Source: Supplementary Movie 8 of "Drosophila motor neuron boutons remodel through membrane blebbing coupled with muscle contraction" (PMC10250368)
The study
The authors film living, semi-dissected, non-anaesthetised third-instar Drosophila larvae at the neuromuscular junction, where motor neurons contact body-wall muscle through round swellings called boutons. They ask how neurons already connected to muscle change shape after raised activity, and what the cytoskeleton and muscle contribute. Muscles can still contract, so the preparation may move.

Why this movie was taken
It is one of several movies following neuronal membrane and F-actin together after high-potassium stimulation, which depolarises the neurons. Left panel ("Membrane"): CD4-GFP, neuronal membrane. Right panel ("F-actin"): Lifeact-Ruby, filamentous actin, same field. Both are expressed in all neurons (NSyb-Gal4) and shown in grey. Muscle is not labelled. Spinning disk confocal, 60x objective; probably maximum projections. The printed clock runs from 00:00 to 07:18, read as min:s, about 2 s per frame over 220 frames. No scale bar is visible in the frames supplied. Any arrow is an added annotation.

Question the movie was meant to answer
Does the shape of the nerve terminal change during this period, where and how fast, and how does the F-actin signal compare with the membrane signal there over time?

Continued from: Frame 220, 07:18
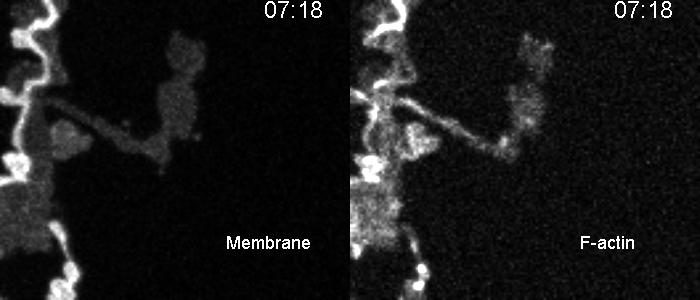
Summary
Motor neurons release glutamate from boutons, and body-wall muscle contracts, probably moving the terminal. After high-potassium stimulation, this mature arbor added no clear bouton for five minutes, while its F-actin patches formed and dispersed within seconds to minutes. The terminal slowly drifted and shortened, and the strong thin process folded into zigzags. Sudden pulls then stretched it and straightened the zigzags, probably because muscle contracted elsewhere.

Around 05:22 to 05:26, a brief lurch was followed by a small membrane lobe on the broad process just below the branch point. It swelled quickly until about 05:36 and slowly afterward. It was larger and rounder after a stronger pull at 06:00, where a pointed tip drew back within seconds. It tapered and grew again after a pull at 06:34, but was blunter and no larger after the last, around 06:54. F-actin was weak during the first swelling, filled the bouton by 06:32 and reached its tip by 07:18. On the branch, thin spikes appeared from about 05:34, and the neck between the middle and end boutons widened at 06:40.

The terminal therefore remodelled in steps. Pressure followed by actin assembly into a cortex is a plausible mechanism, but it was not measured.

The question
The movie clearly shows one new bouton. CD4-GFP reveals only a gently convex edge on the broad process until 05:22, but a distinct bouton at 06:32 and 07:18. The first bud formed in about 10 to 12 seconds, and its outline roughly tripled by the end, with the larger steps around the 06:00 and 06:34 pulls and slower growth between. There was no net retraction of the bouton.

The F-actin comparison is answered partly. Relative to membrane, Lifeact-Ruby in the bud was about half the middle bouton's level until 05:44, began rising before the 06:00 pull, matched it by about 06:26 and was usually somewhat above it from 06:36. F-actin enrichment therefore followed membrane expansion, as in blebs of other cells, which start without F-actin (PMC3989058). There a reformed cortex usually retracts the bleb within one to two minutes (PMC4632591); this bouton stayed. In the companion high-potassium movie of sequential budding, a bouton likewise bulged with little F-actin. However, motion, focus and small timing differences between channels limit precision. This single event does not establish its cause, and boutons also form without stimulation in other movies of the study.

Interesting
1. The F-actin punctum in the neck of the end bouton faded between about 05:44 and 06:26, and by 06:40 the neck had widened about two and a half times and stayed wide. An actin constriction might have been released, or fluid pushed between boutons. The widening is clear, but rotation could contribute, and in the first minute the neck was poor in F-actin without widening. Local actin disruption with volumetric imaging would test it.

2. The strong, thin process folded into zigzags as the terminal shortened and straightened during each strong pull, while the broad one budded. Axonal slack might protect it from strain, or the two neuron types might differ in stiffness. The folding is clear; the link to budding is a guess. Type-specific drivers and controlled muscle stretch would test it.

3. Thin CD4-GFP spikes appeared on the middle bouton by 05:34 and on the neurite, bend and end bouton from about 06:04 to 06:12, some later knob-tipped, though none were visible at 05:08. They are probably filopodia, which raised potassium also evokes elsewhere at this synapse (PMC6709223). I am fairly confident they are real, because they persist for over a minute, but not of their identity. Faster volumetric imaging with a second membrane marker would settle it.

